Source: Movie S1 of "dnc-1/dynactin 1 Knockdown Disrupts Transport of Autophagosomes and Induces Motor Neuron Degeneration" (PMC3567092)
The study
The authors express a small hairpin RNA against dnc-1, the worm homolog of dynactin 1 (part of the dynein/dynactin motor complex), in C. elegans motor neurons, and examine axonal transport, neuron shape and locomotion. Control worms carry a control hairpin construct.

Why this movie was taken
It is the control(RNAi) recording for in vivo transport of a synaptic vesicle marker. Red is SNB-1::DsRed (synaptobrevin); green is GFP expressed with the hairpin from the acr2 promoter in ventral motor neurons. The methods describe levamisole-anaesthetised worms on agarose pads, confocal imaging with a 63x objective, at 1 frame/s. Single panel; no clock is visible. The printed scale bar is hard to read, probably 10 µm. The identification follows the caption and file order; the frames alone do not rule out a cultured neuron (filmed elsewhere in the paper with a different red marker, Lgg1::DsRed). Some frames may be duplicates.

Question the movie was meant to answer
What do the red puncta do over time in a control motor neuron: do they change position, and if so in which direction and how far?

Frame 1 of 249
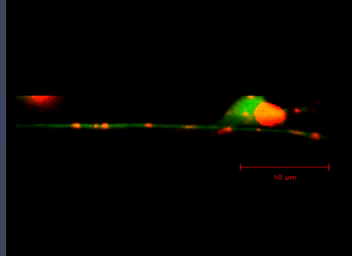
A ventral motor neuron is supplying its processes with synaptic vesicle membrane. The acr2-driven GFP fills its cytoplasm, showing a cell body a few micrometres wide lying against a thin neurite that continues past it on both sides. SNB-1::DsRed marks synaptobrevin, a vesicle membrane protein made in the soma. From other work in worms, the kinesin-3 UNC-104 carries synaptic vesicle precursors outward along microtubules, while dynein, with dynactin as its processivity and cargo-linking partner, hauls material back. Both motors often share a cargo, so pauses and reversals are normal. This control hairpin should leave dynactin intact, setting the baseline for dnc-1 knockdown.

At this moment SNB-1 is concentrated in discrete puncta strung unevenly along the neurite, some closely paired and others several micrometres apart, with a few more in the soma. These could be travelling carriers, paused cargo or vesicle clusters at presynaptic sites; one frame cannot separate them. The much larger SNB-1::DsRed mass at one side of the soma is too big to be a transport carrier. It is probably accumulated protein in a Golgi or lysosomal compartment, or DsRed aggregate, although a neighbouring cell is possible. Displacement toward or away from this soma will be the test, though the neurite's microtubule polarity is not visible.

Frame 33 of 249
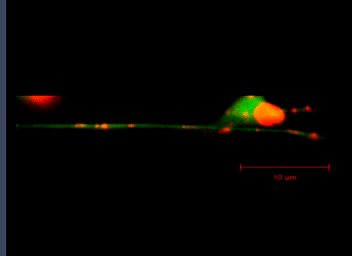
The motor neuron is moving SNB-1 carriers along its neurite while neighbouring clusters stay anchored, so the puncta mix mobile and held cargo. The single punctum between the soma and the close pair first edges about 0.6 µm toward the soma, then reverses. It covers over 1 µm outward between frames 12 and 17 and ends roughly 2 µm farther from the soma, while the pair hardly moves, which rules out drift.

A fainter carrier travels without reversing: it emerges on the outer side of the farthest cluster at frame 19 and covers almost 4 µm outward by 27, then leaves the field. Each image is stored about twice, so at one image per second this is close to 1 µm/s, the pace of motor-driven vesicles in other worm motor neurons (PMC3554613). UNC-104 would drive it if plus ends point outward here, which is not visible.

Inside the soma, an SNB-1 punctum travels down from the perinuclear spot between frames 25 and 33 and reaches the structure at the soma–neurite junction, probably delivering membrane to it. Beyond the soma, one punctum elongates and divides by 25; its outer half moves about 1 µm away.

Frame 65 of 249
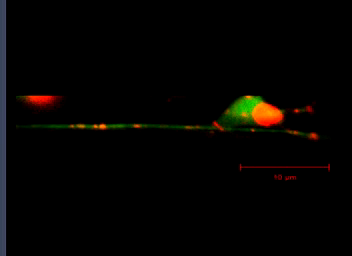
The neuron now pulls its mobile SNB-1 carrier back toward the soma, undoing part of the earlier outward run. Measured against the close pair, the carrier makes a small inward step, slips back, then moves just over 1 µm inward between frames 49 and 57. It drifts outward again and ends about 0.8 µm nearer the soma. A run with reversals on both sides fits dynein/dynactin and a kinesin such as UNC-104 alternating on one cargo, although the motors are not labelled. A second cargo nearer the soma does the same: part of it moves about half a micrometre outward by 37–41, then back over 1 µm by 49. The pair stays put, and the farthest cluster divides into a fixed outer punctum and an inner part edging toward the soma.

At the soma–neurite junction, the SNB-1 structure that the soma carrier reached gathers into a compact body by 35. It then draws out into a rod nearly 2 µm long, lying along the first micrometre of the neurite at 42–44. It swings back across the neck by 54 as a rod about 1.5 µm long and holds there. It may be a tubular carrier or endosome of this cell, although its tip extends beyond the GFP-filled cytoplasm and a neighbour remains possible.

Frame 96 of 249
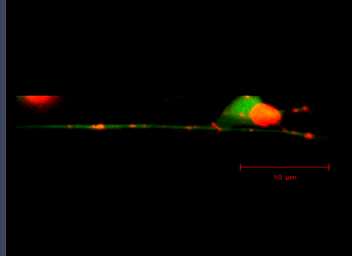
The neuron delivers SNB-1 cargo into the pair cluster by a slow inward movement. The inner part of the farthest cluster closes on the pair through frame 75 and has reached it by about 79, after roughly 1.5 µm of travel, leaving the fixed outer punctum behind. The pair is now one elongated cluster. Several puncta dim briefly around 79, a focus change, but the approach was already visible before it. Dynein/dynactin is a reasonable guess for this inward pull, if plus ends point outward here.

The mobile carrier stays near the position of its earlier inward run. Relative to the pair it moves about half a micrometre toward the soma by frame 91, then slips back outward by 96. A faint punctum is left behind on its soma side, so the carrier probably divided, as if different vesicles in it followed different motors or tracks.

Beside the large SNB-1 mass, a punctum on the adjoining process at frame 81 lies against the mass at 83–93 and on the process again at 96. If it is one carrier, it shuttled about 0.5 µm, hinting at exchange with the process.

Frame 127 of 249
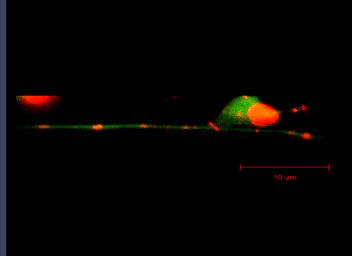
The motor neuron releases SNB-1 cargo from its held pair cluster and drives it outward. The cluster bulges on its outer side at frames 115–120 and sheds an elongated carrier by 121. That carrier reaches the waiting outermost punctum by 123, and the two move off together, so by 127 the cargo lies about 3 µm beyond the punctum's old position and almost 5 µm from where it began to leave the pair. At about one second per distinct image this is near 1 µm/s, in the range measured for motor-driven vesicles in other worm motor neurons (PMC3554613). The pair's hold is therefore reversible. A moving carrier can also pick up or set off a stationary one, perhaps by bringing active motors.

After a long pause the mobile carrier starts in the opposite direction almost at once, moving nearly 2 µm inward between 122 and 127, about 0.6 µm/s. The rest of the pair stays fixed between them, which excludes drift. This fits a kinesin such as UNC-104 pulling one cargo out and dynein/dynactin pulling the other back, if plus ends point outward.

Beyond the soma, a small punctum steps about 0.8 µm outward between frames 111 and 117, then stops. The punctum beside the SNB-1 mass touches it again at 106, then disappears.

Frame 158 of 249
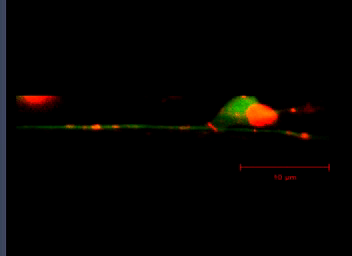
The motor neuron reverses both of its recent cargo runs, so SNB-1 carriers converge on the pair cluster, which again holds its place. Outer cargo stays put until about frame 132, then most of it travels roughly 3 µm toward the soma by 143, leaving a small remnant at the turning point until 139. By 144–148 the returning cargo has resolved into two puncta. The inner one jitters, ending just over 1 µm from the pair, while the other ends about 3 µm away, as if the cargo divided between motors or tracks.

The mobile carrier first makes a further 1 µm inward excursion and returns. Between 153 and 158 it runs about 3 µm outward, close to 1 µm/s at one second per distinct image, leaving a faint elongated trace behind. It is followed through intermediate positions, so it is one carrier. This back-and-forth fits shifting dominance between dynein/dynactin and a kinesin such as UNC-104. The pair may be a capture site, but neither carrier has merged with it.

On the process leaving the SNB-1 mass, the distal punctum shifts about half a micrometre outward and becomes a faint, diffuse patch by 149, through dispersal or focus loss.

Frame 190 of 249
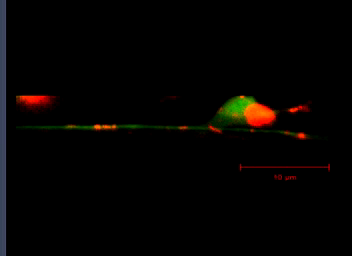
The motor neuron brings SNB-1 cargo into the pair cluster from both sides, supporting the idea that this is a capture site. The mobile carrier first slips slightly toward the soma by frame 163, then moves outward about 1 µm and joins the pair by 165 as one elongated cluster. The nearest outer punctum moves in over its last micrometre at 167–169 and has joined by 171. The union is loose: a punctum stands off the soma side again from about 173, and by 190 the site is a chain of puncta about 2 µm long. Vesicles are probably held by weak, reversible tethering while kinesin and dynein/dynactin still tug on them.

The other outer punctum does not join. It jumps about 1 µm outward at 158–160, then creeps back to roughly its earlier place by 180. Near the soma, another SNB-1 cargo sheds a fragment that lies about 1.5 µm outward at 165 and rejoins it by about 180.

On the process leaving the large mass, the faint patch regains distinct puncta by 169, then forms a connected string; refocusing could contribute. The junction rod tilts between 169 and 174 without clear travel along the neurite.

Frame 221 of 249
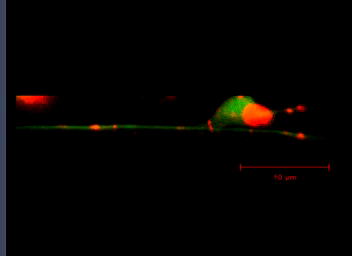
The motor neuron sorts its loosely held SNB-1 chain into two pools, supporting weak, reversible capture. The chain opens at frame 196, bridges again at 200 and by 202–205 has parted. Its middle puncta join the outer end, leaving one punctum nearly stationary about 2 µm away on the soma side. Brief outward pulling, perhaps by UNC-104, or vesicle clustering could produce this. The faint outer cargo makes a quick 1 µm outward step between 204 and 207, then gives back about half of it by 221.

The cargo nearer the soma sheds a small carrier at about 196. It runs roughly 1.5–2 µm inward by 202, near 0.6 µm/s, and is lost close to the soma neck, while the parent cargo dims as if it had given up vesicles. This is the direction expected of dynein/dynactin if plus ends point outward here.

At the soma junction, the SNB-1 rod starts to turn at 194, curves along the soma flank by 200–205, then swings back across the neck by 211. This bending favours a flexible membrane tubule in or against this soma over a rigid aggregate, though a neighbour's membrane remains possible. The string leaving the large mass separates into two puncta, without long travel.

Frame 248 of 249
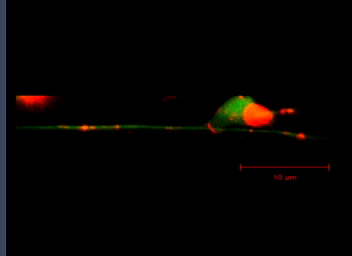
The motor neuron ends the recording with a short burst of movement after about 20 frames of near-stasis, broken only by shifts under 1 µm. The bright cluster that formed from the chain holds its place through frame 244. By 248 it lies just over 1 µm farther from the soma, leaving a small punctum trailing on its soma side, so some vesicles probably detached or lagged as outward motors, perhaps UNC-104, took over. The dim cargo nearer the soma moves nearly 1 µm outward slightly earlier, at 243–244. The solitary punctum between them stays within about 0.3 µm, which excludes drift.

On the process leaving the SNB-1 mass, the outer punctum closes on the inner one at 243–244, and one of them lies about 0.8 µm nearer the mass by 248. These moves fall in different successive images, so they are separate transport events and not one jump of the recording.

Overall, this control neuron moves SNB-1 cargo both ways, mostly in 1–3 µm excursions with pauses and reversals, and at about 1 µm/s during runs. Longer outward travel also occurs: the faint carrier that left the field by frame 29 and the cargo released from the pair before 127. Other clusters remain nearly fixed.

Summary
This control motor neuron carries synaptobrevin-bearing membrane along its neurite in short, mostly reversible runs while holding other clusters in place. A kinesin such as UNC-104 probably competes with dynein/dynactin on each cargo, though neither motor is labelled. One SNB-1 carrier moves about 2 µm outward by frame 33, and over 1 µm back between 49 and 57. A fainter one runs almost 4 µm outward over frames 19–27 and leaves the field. Cargo reaches the fixed pair cluster from outside by 79. At 115–121 the pair sheds a carrier that meets the outermost punctum and moves off with it, 3 µm beyond that punctum's place by 127, while the first carrier moves nearly 2 µm inward. Both then reverse, the outer cargo by 143 and the carrier by 158. Cargo joins the pair from both sides by 171, forming a loose chain that parts into two pools by 205. Near-stasis follows until 243, then a roughly 1 µm outward step by 248. Soma and neurites drift together by about 1.4 µm, so displacements are judged against them. The file holds about 120 distinct images, each shown about twice, so at one image per second it spans about two minutes.

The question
SNB-1 puncta do change position, in both directions, mostly by 1–3 µm per excursion and up to 4–5 µm outward. Outward travel shows at frames 12–33, 19–27, 115–127, 153–158 and 243–248; inward travel at 49–57, 65–79, 122–131, 132–143 and 196–202. Runs reach about 1 µm/s, close to dense-core vesicles in worm motor neuron dendrites, 1.3 µm/s outward and 0.9 µm/s inward (PMC3554613). Other puncta stay nearly fixed: the pair cluster keeps its distance from the soma in frames 1, 65 and 127. If identity survives the merging at 165, the mobile carrier ends about 2 µm farther out. Direction relative to the soma is clear, but which motor it implies is not. In the worm motor neuron DA9, axonal microtubules are plus-end-out and dendritic ones mostly minus-end-out (PMC3591006), and the process type here is unknown. In the companion knockdown recording most puncta keep their places, apart from shifts of about 1 µm or less. That agrees with a dynactin role but is one crowded field.

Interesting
First, the pair cluster gains cargo by 79 and 171 and sheds a carrier at 115–121. It may be a presynaptic capture site with weak, reversible tethering. Confidence is fairly high for capture and release, moderate for a synapse. Co-labelling an active-zone protein such as UNC-10 and photobleaching the cluster would test location and exchange.

Second, a carrier released from the pair meets a stationary punctum, and the two leave together at 121–127, then partly separate again by 133–148. Moving cargo may mobilise paused cargo by sharing motors. Confidence is low from one event. Faster two-colour imaging of UNC-104 and SNB-1 would test this, and EBP-2 comets would give the polarity.

Third, a soma punctum reaches the SNB-1 structure at the soma–neurite junction at 25–33. The structure then compacts, stretches along the neurite by 44, and later bends and swings back at 194–211. It could be a membrane tubule, possibly endosomal. Confidence is fairly high that it is flexible, moderate that it belongs to this cell. A plasma-membrane marker with z-stacks, plus RAB-5 or RAB-10 labelling, would decide.

